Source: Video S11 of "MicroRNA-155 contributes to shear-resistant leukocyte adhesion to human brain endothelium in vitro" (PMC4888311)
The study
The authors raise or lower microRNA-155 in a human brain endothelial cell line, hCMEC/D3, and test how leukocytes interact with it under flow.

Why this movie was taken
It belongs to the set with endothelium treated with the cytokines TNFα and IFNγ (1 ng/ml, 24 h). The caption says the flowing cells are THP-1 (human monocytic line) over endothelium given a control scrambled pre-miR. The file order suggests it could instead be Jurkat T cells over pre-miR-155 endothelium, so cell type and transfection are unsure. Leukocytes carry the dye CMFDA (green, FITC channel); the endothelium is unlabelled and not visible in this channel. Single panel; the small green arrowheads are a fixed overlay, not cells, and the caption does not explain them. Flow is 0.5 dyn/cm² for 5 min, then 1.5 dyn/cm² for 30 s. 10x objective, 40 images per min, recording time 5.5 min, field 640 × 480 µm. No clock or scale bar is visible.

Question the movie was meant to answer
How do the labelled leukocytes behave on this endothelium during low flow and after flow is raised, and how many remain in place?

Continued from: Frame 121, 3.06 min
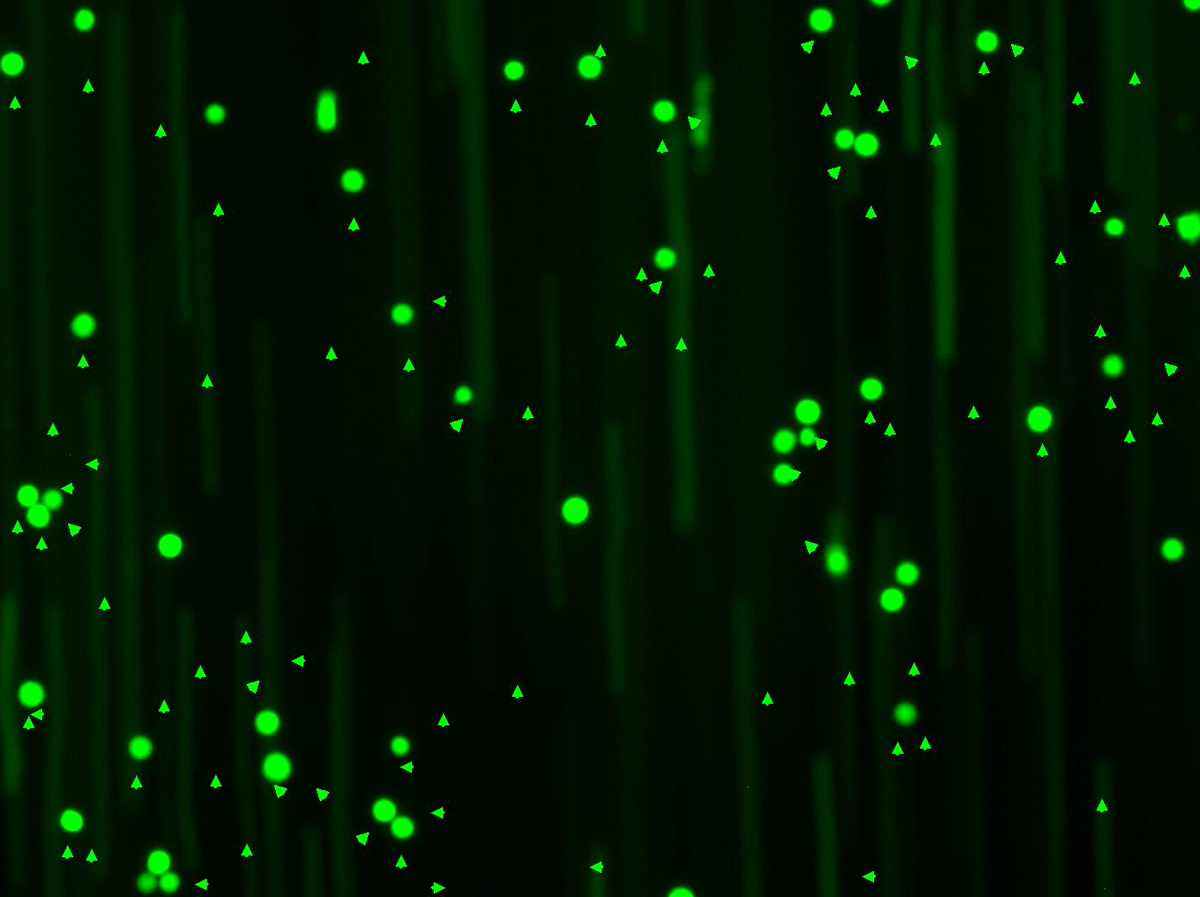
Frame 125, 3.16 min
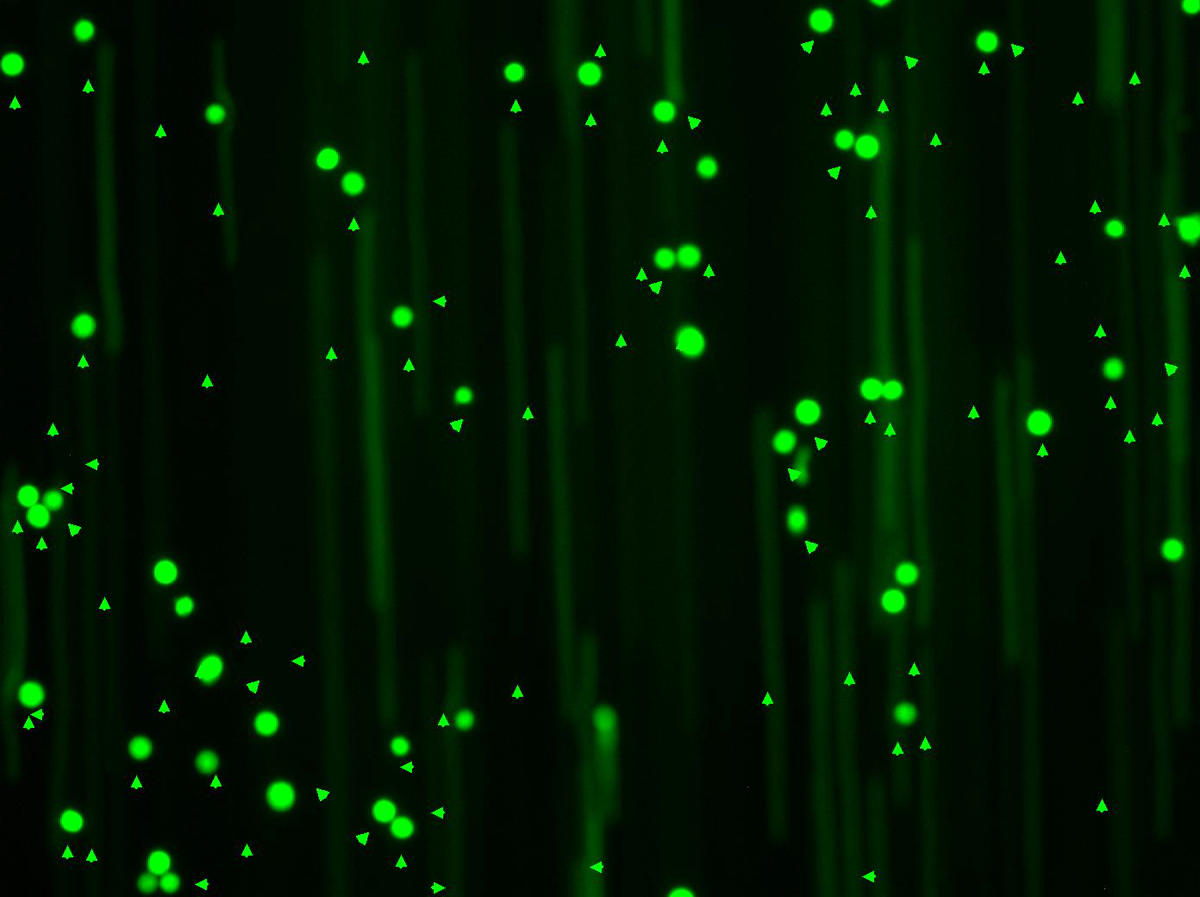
The endothelium is still gaining leukocytes, about 54 compact bodies against 47 some 6 s earlier, because new bonds outpace failures. Three newcomers brake in sequence, for example 28, 13, then 2 µm per image, consistent with bonds accumulating until they balance drag. Of the two undecided cells, one slowed the same way and held, while the other vanished within 1.5 s. The leukocyte last seen smearing downstream is compact again in its lane and persists, so its slip ended in recapture.

Firmness still varies. A large isolated cell jumps about 37 µm, then 17 µm, then apparently releases into a downstream smear. In a cluster of four, the small inner cell and its most downstream partner each slip about 20 µm in the same image, the small one still blurred by motion, while the other two stay fixed. The two may have collided, though independent bond failure is possible. Neither small size nor neighbours therefore guarantee a fixed hold, pointing again to each cell's endothelial bonds. Yet two newcomers stop touching bound cells, one holding for three images, so local recruitment continues.

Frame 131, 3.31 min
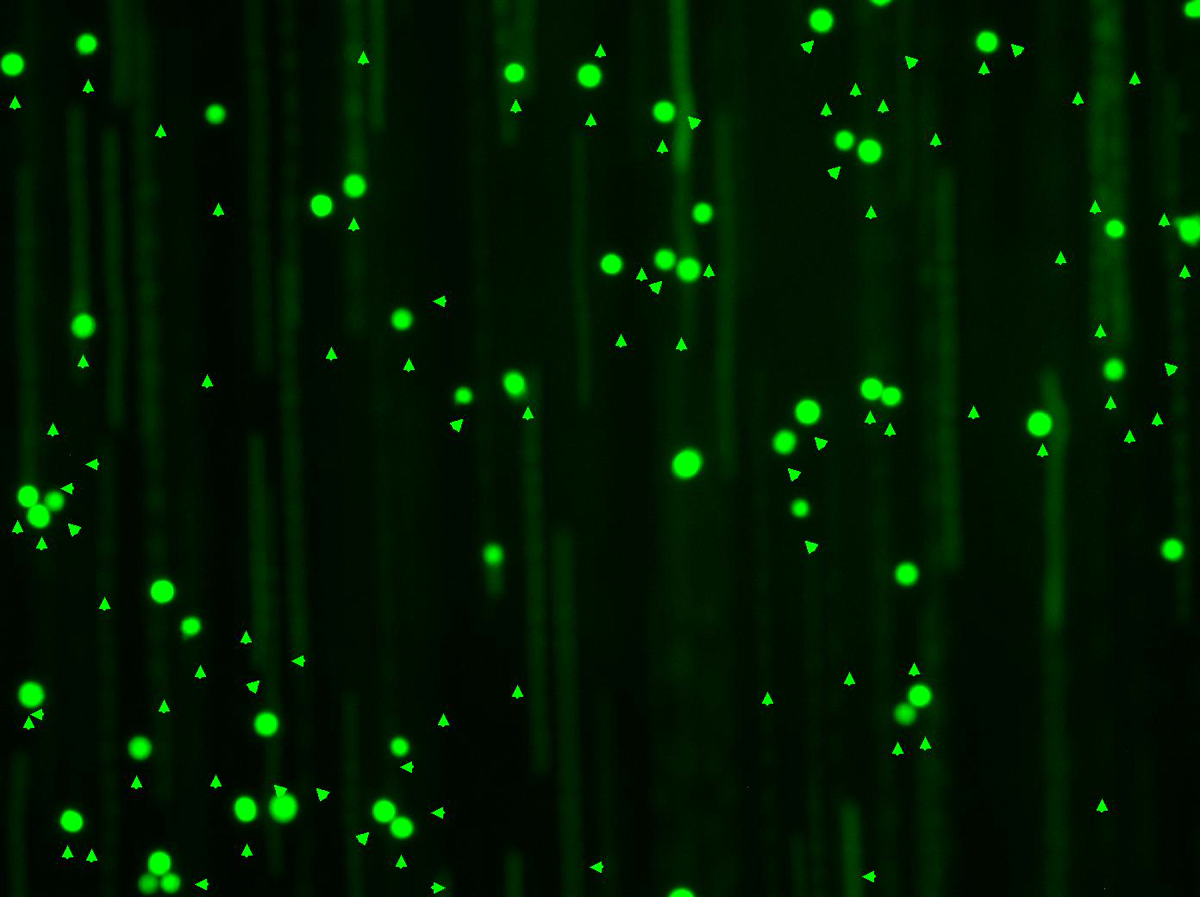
The endothelium briefly holds its population level, about 55 leukocytes now against 54 some 9 s earlier, because captures and losses happen to cancel; most older cells stay fixed.

Bound cells show different bond dynamics. A large cell travels about 65 µm in steps of 5–23 µm without arresting or leaving, as expected if bonds at its rear break about as fast as new ones form; its size probably adds drag. A smaller cell brakes from about 11 to 1–2 µm per image. The two cells that slipped together from the cluster part ways: the small one moves about 15, 2, 1, then almost 0 µm per image and holds, while its larger partner is gone. Another cell slips off its pair, runs about 50 µm, and stops just upstream of a bound cell, adding to the evidence for local recruitment.

Contact can also coincide with loss. One cell releases upstream of another and both smear together, possibly through collision; a single cell then brakes nearby, either a survivor or a newcomer. A further cell accelerates away toward the downstream edge. Three newcomers remain undecided, one already blurring downstream.

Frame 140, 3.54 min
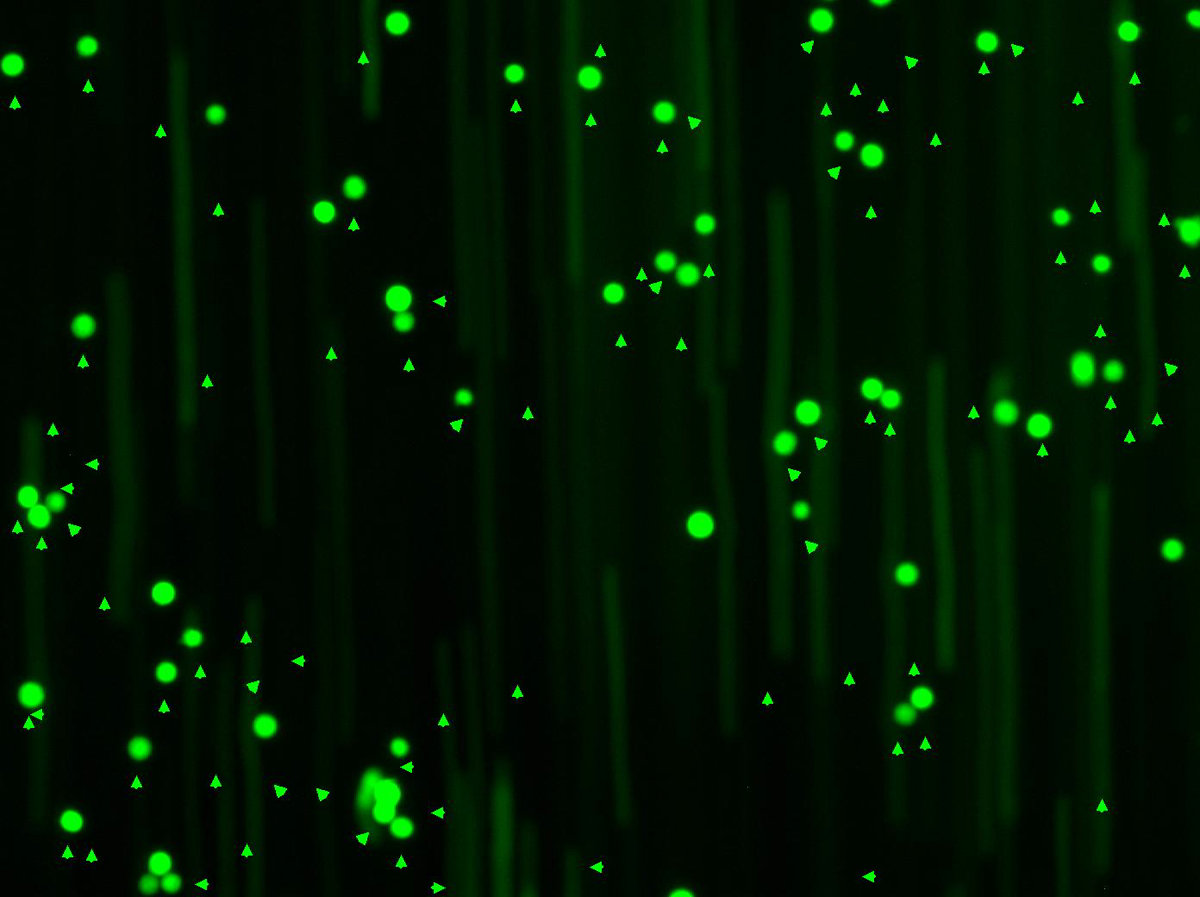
The endothelium is a net recruiter again: it holds about 59 leukocytes against 55 some 14 s earlier, from about eight arrivals and four losses.

The large cell that had been rolling now brakes: about 21 µm in 3 s, then only 1-4 µm per image, almost stopping. Bonds have evidently caught up with drag, so size did not prevent arrest. One newcomer stops directly upstream of a bound cell and holds for about 9 s. Three others end beside bound cells, but they are still moving or only just seen, and a fourth cell joining a trio is gone within about 3 s.

Stopping can also be brief. One leukocyte apparently slips about 70 µm, moves only about 2 µm per image for some 3 s, then releases. Two neighbours, bound for roughly 15 s or more, slide about 19 and 10 µm in the same image and vanish together, perhaps after a collision. Because nearly all the other cells stay bound, a local bond failure explains this better than a rise in flow.

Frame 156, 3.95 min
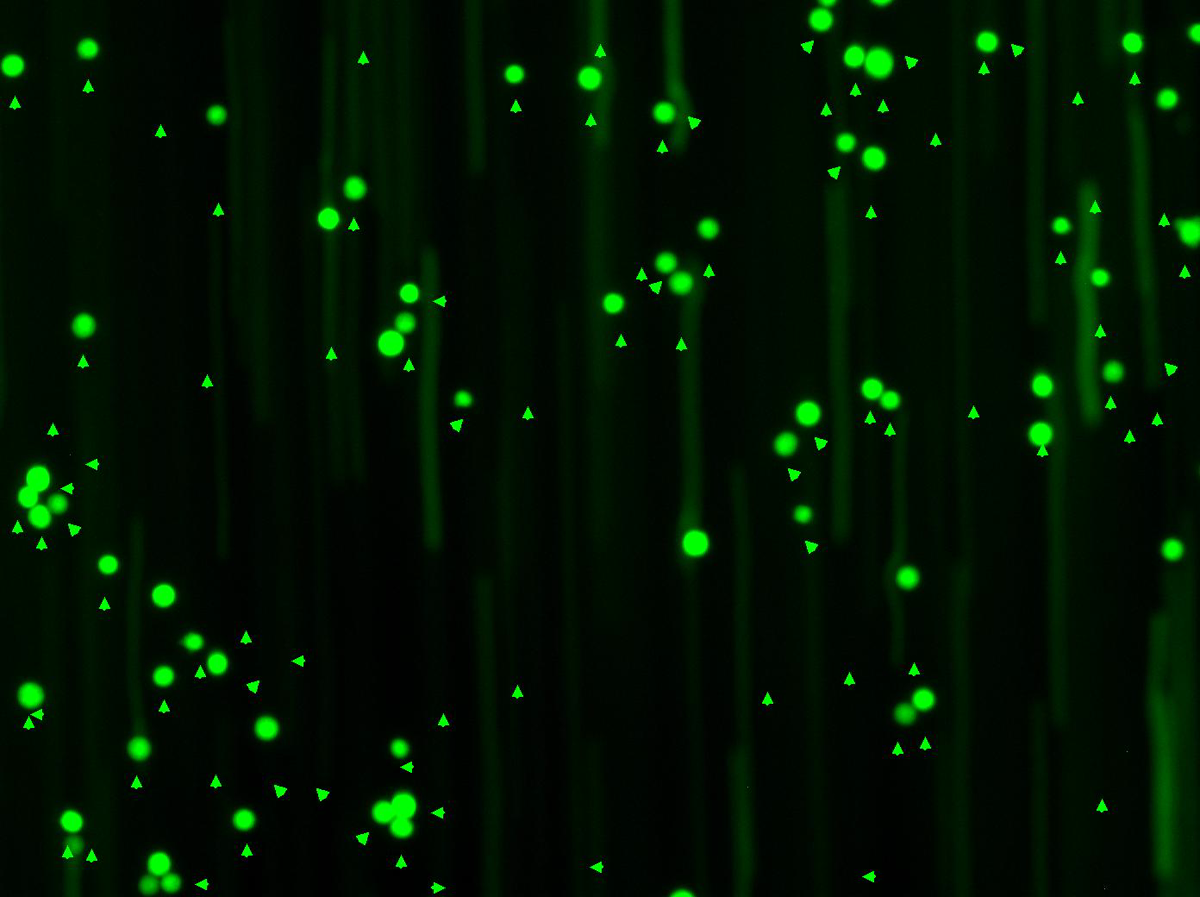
The endothelium is still accumulating leukocytes, about 66 against 59 some 25 s earlier, at nominal low flow; roughly eleven arrivals outweigh four departures, and nearly all other cells stay bound. Arrest is not always a smooth slowing: one newcomer advances irregularly, about 4-16 µm per image and some 33 µm in its last 4-5 s of motion, then stops almost at once, with only 0-2 µm per image afterward. Its bonds probably kept failing until one contact became strong enough to hold. Others do slow progressively. The large cell that had almost stopped creeps only about 10 µm, so its attachment is holding.

Bonds also turn over without complete detachment. One large cell slides about 24 µm around its bound neighbour, from upstream to downstream, then stays put for about 10 s. A cell farther up that lane is lost, and within two images one stops beside the pair about 110 µm downstream, a probable recapture. Two recently slowed cells fail, one stretching before it leaves, while a firmly bound neighbour remains.

Several arrivals settle just upstream of previously vacant arrowheads, strengthening the view that these mark later positions. The newest cells remain undecided.

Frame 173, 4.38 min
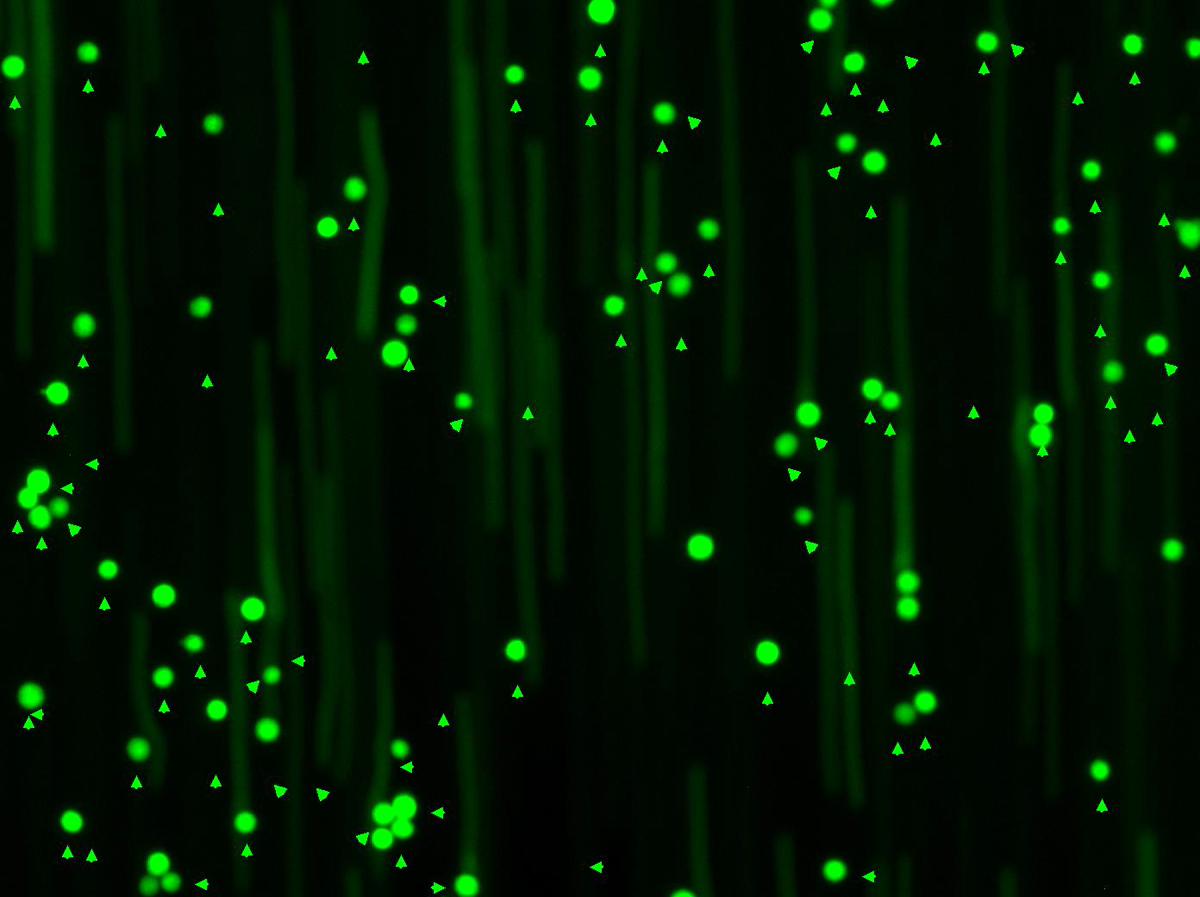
The endothelium is now in its most productive phase so far, holding about 79 leukocytes against 66 some 26 s earlier at nominal low flow. About fourteen arrivals remain and only two cells are lost: a faint newcomer, and a large cell that crept only about 6 µm before going.

Braking again precedes arrest. One cell moves about 14, 5, then almost 0 µm between views, as expected if bonds accumulate beneath it, while several others hold almost where they first appear. Some older bonds still yield: one cell rolls or creeps about 25 µm, and another speeds up late in a 23 µm slide, so its grip may be weakening.

A third creeps about 15 µm and stops on touching a bound cell downstream, which probably blocks it. Contact remains conditional, since a cell smeared against a fixed leukocyte is soon gone without dislodging it.

Nearly all the newcomers lie beside formerly vacant arrowheads, strong support for these marking later positions.

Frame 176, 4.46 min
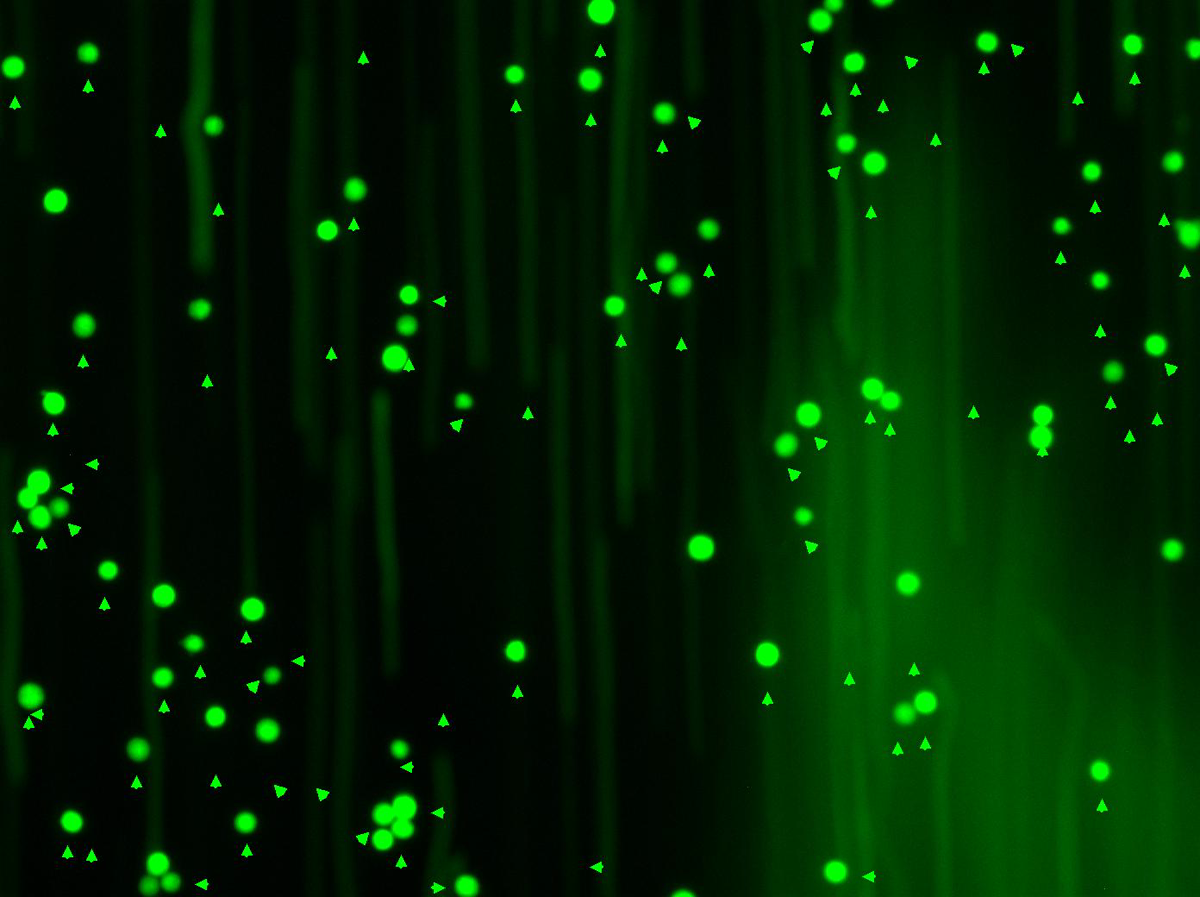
The endothelium is roughly holding its population, about 79 leukocytes as before, because the short interval brings one visible loss and one still-undecided arrival at nominal low flow. Nearly every bound cell keeps its place, so established bonds are balancing drag. Younger attachments are still tightening: one cell moves about 8, 2, then 1 µm per image, and another creeps about 6 µm and nearly stops, as expected if integrin bonds multiply beneath them.

Contact again fails to anchor. The downstream member of a touching pair is gone within 1.5 s while its partner stays fixed, and a cell that briefly joins the group of four blurs and leaves within about 3 s without dislodging it. Each cell's own endothelial bonds probably decide its fate.

A broad haze of dye signal now spreads over the downstream part of the field. It is probably a large leukocyte clump or dye-rich material passing far above focus, not new adhesion, and the bound cells beneath it do not respond.

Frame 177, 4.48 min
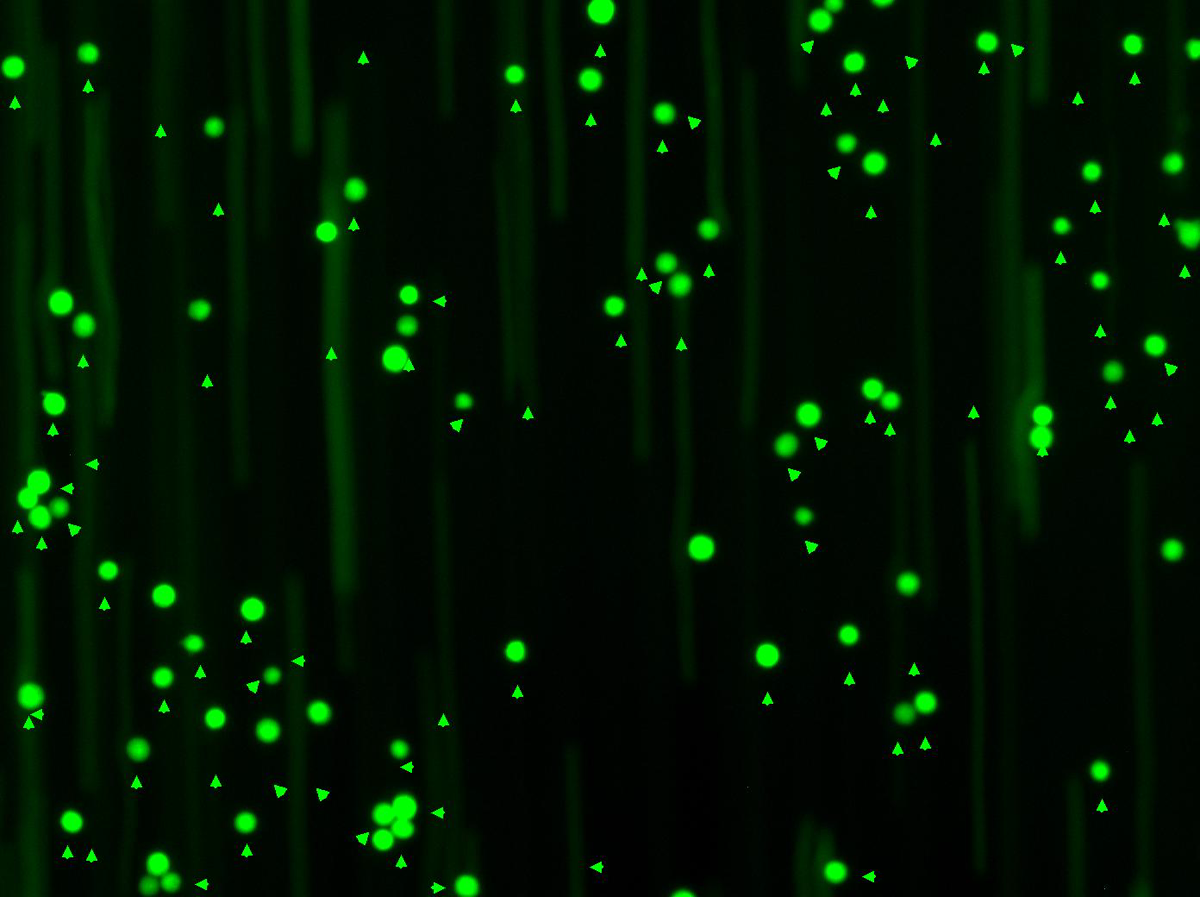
The endothelium gains slightly, to about 81 leukocytes from 79 some 1.5 s earlier at nominal low flow. Two compact newcomers appear, one just upstream of a formerly vacant arrowhead and one about 30 µm from a bound cell. Each is seen only once, so tethering is likely but arrest is undecided.

One isolated leukocyte apparently lets go, moves about 54 µm downstream and reappears just upstream of a bound neighbour. The match in size and flow lane favours slip and recapture, though loss plus a new arrival is possible. If so, its few bonds probably failed together and new ones formed where the neighbour slowed the local flow.

Nearly all the other cells shift by a micrometre or less, so their bonds balance drag. The haze has gone within one image while the cells beneath it remain, supporting dye-rich material carried past above focus rather than adhesion.

